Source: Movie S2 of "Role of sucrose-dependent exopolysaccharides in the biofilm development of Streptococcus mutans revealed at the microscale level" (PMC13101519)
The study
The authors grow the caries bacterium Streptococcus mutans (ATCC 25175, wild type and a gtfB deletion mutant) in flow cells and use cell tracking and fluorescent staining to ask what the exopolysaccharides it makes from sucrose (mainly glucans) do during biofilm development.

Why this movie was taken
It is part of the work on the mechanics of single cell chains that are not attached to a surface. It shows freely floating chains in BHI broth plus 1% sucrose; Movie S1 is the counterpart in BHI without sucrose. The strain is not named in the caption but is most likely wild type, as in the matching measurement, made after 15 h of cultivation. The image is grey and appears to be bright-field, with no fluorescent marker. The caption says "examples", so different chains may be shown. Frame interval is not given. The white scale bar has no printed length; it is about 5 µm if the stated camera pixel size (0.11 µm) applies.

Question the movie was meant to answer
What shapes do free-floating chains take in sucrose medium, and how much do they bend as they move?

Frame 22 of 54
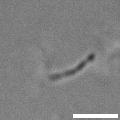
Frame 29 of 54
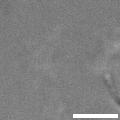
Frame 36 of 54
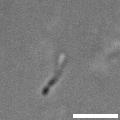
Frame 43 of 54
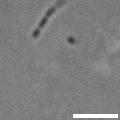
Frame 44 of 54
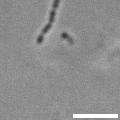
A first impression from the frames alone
The bend reverses as a whole zigzag, as a rolling chain with a built-in shape would, and not as soft joints would. Seen: the middle junction turns up to about 30° to either side (e.g. frames 16, 20, 22, 31, 35, 40, 44, 48-49, 52-53). In the sharp views the end cell leans the opposite way and switches side with it. From frame 52 to 53 the zigzag becomes roughly its mirror image while the heading barely changes. Established: a slender body rolls about its long axis much more easily than it turns end over end. Inference: most apparent bending is one fixed shape seen at different roll angles. A 2D curvature measurement would then mistake frozen shape and roll for flexibility, which matters directly for stiffness estimates with and without sucrose.

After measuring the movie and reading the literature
A floating bacterial chain mostly rolls, hardly bends
In sharp views, one floating chain of tooth-decay bacteria that seems to flex behaves like a single fixed, slightly twisted zigzag seen from different sides as it rolls, so its apparent bending says little about how soft its joints are.

The main limits come first: this is one chain, without 3D imaging, and the clean result holds for sharp, flat views. When I added 16 poorer frames, only 8 fell near the predicted shape, and three (12, 43, 53) were clearly off. They are blurred, tilted, clipped or overlapped, but I cannot prove that this is why.

The paper uses floating Streptococcus mutans chains to argue that sucrose-made glucan stiffens them: persistence length from flat images is 7.1 um with sucrose and 4.0 um without. That treats visible bends as softness. Does the chain in Movie S2 bend at all?

I fitted a four-unit chain to 21 of 54 frames and let the image choose which end was which. The middle joint swings from about -28 to +28 degrees and stops at the same value on both sides. The joint next to the short end cell leans the opposite way in proportion (r=-0.92). So the first reader's observation is right. Alone, it would also fit one soft bending mode, and the flip at frames 52-53 proves little: frames are 5 s apart and frame 53 is obscured.

The third joint, which the reader did not report, is the stronger test. It is near 10 degrees when the middle joint looks straight and mostly small when the middle is fully bent. In 20 of 21 frames the two angles lie within 20% of one ellipse, as for a solid, slightly twisted zigzag that rolls. Soft joints fail in 0 of 60 simulations each, coupled or not, meaning none fits as well; freely swivelling bends fail too. Synthetic soft chains put through the same fit do not make the ellipse. Early frames predict late ones, and focus along the chain follows the computed roll.

In these views each joint flexes by less than about 2 degrees, implying a thermal persistence length near a millimetre or more; the flat middle-joint angles give about 10 um. Occasional movement of the far joint is not excluded. The roll is not free: 17 of 21 frames show one side.

Without sucrose (Movie S1) the one chain followed always bends the same way and looks shorter when straighter (48 frames): compatible with a rocking hook, not decisive.

The passages and figures checked do not treat roll or built-in shape. The software's authors warn about motion outside two dimensions, and the same effect is known in curved microgel chains. This is a new case of a known pitfall. Whether it affects the published comparison, and what sets the joints, is untested.

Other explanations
1. Independent elastic joints: rejected in sharp frames (0 of 60; synthetic control). About 1%.
2. One soft antisymmetric bending mode: explains opposite leans and sign reversal, so the first reader's evidence alone did not exclude it; fails on the fixed extreme and the out-of-phase third joint (0 of 60 correlated draws). About 2%.
3. Fixed bends with freely swivelling joints: expected radius scatter 0.29, observed 0.08; 0 of 5,000. About 1%.
4. Mostly rigid, but with the far B-C joint truly moving at times: would explain frames 12, 43 and 53. Not excluded; about 6%. Flex of 1-1.5 deg at every joint is also allowed and counts as nearly rigid.
5. Fitting or selection artefact: synthetic fits do not create the ellipse, but sharp views were hand-selected and the extra frames agree only half the time. About 3%.
6. Spliced chains: unlikely; early and late frames share one shape.

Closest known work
- PMC6432013 (opened), nearest: linear microgel chains with fixed C, S and L shapes; apparent curvature changes in 2D are attributed to out-of-plane rotation, and persistence length is bounded as much greater than length. Same phenomenon and logic. New here: a bacterial chain, roll about the long axis, and a joint-by-joint ellipse test giving shape and roll.
- PMC3989245 (opened): the Persistence software paper; freely fluctuating filaments must be constrained to 2D with both ends in focus. States the pitfall.
- PMC9326267 (opened): filamentous cyanobacteria; separates intrinsic curvature from elastic bending.
- PMC13463538 (listing only): quenched curvature in adsorbed collagen gives non-Gaussian angles.
Nine searches found no such report for streptococcal chains; they cover titles and abstracts of open papers only.

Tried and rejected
- Fit without priors gave nonsense in clipped frames; priors added.
- 19 remaining frames refitted: 3 failed (15, 32, 34); 16 passed, 8 in band. Near the band: 17, 19, 21, 26, 50 at 0.59-0.77 (below); clearly off: 12, 43, 53. Frame 25, off the ellipse in a check, is on it after refitting with the other polarity. Frame 46 polarity remains ambiguous.
- Segmented fit of the S1 chain failed; replaced by skeleton tracing.
- First synthetic test had large outlier errors (E-A sd 27 deg); repeated with wrapped angles and robust errors.
- Frames 52-53 as evidence: dropped; at 5 s per frame flexing or rolling could both flip the chain.
- Uniform free rolling: not supported (17 of 21 on one side).

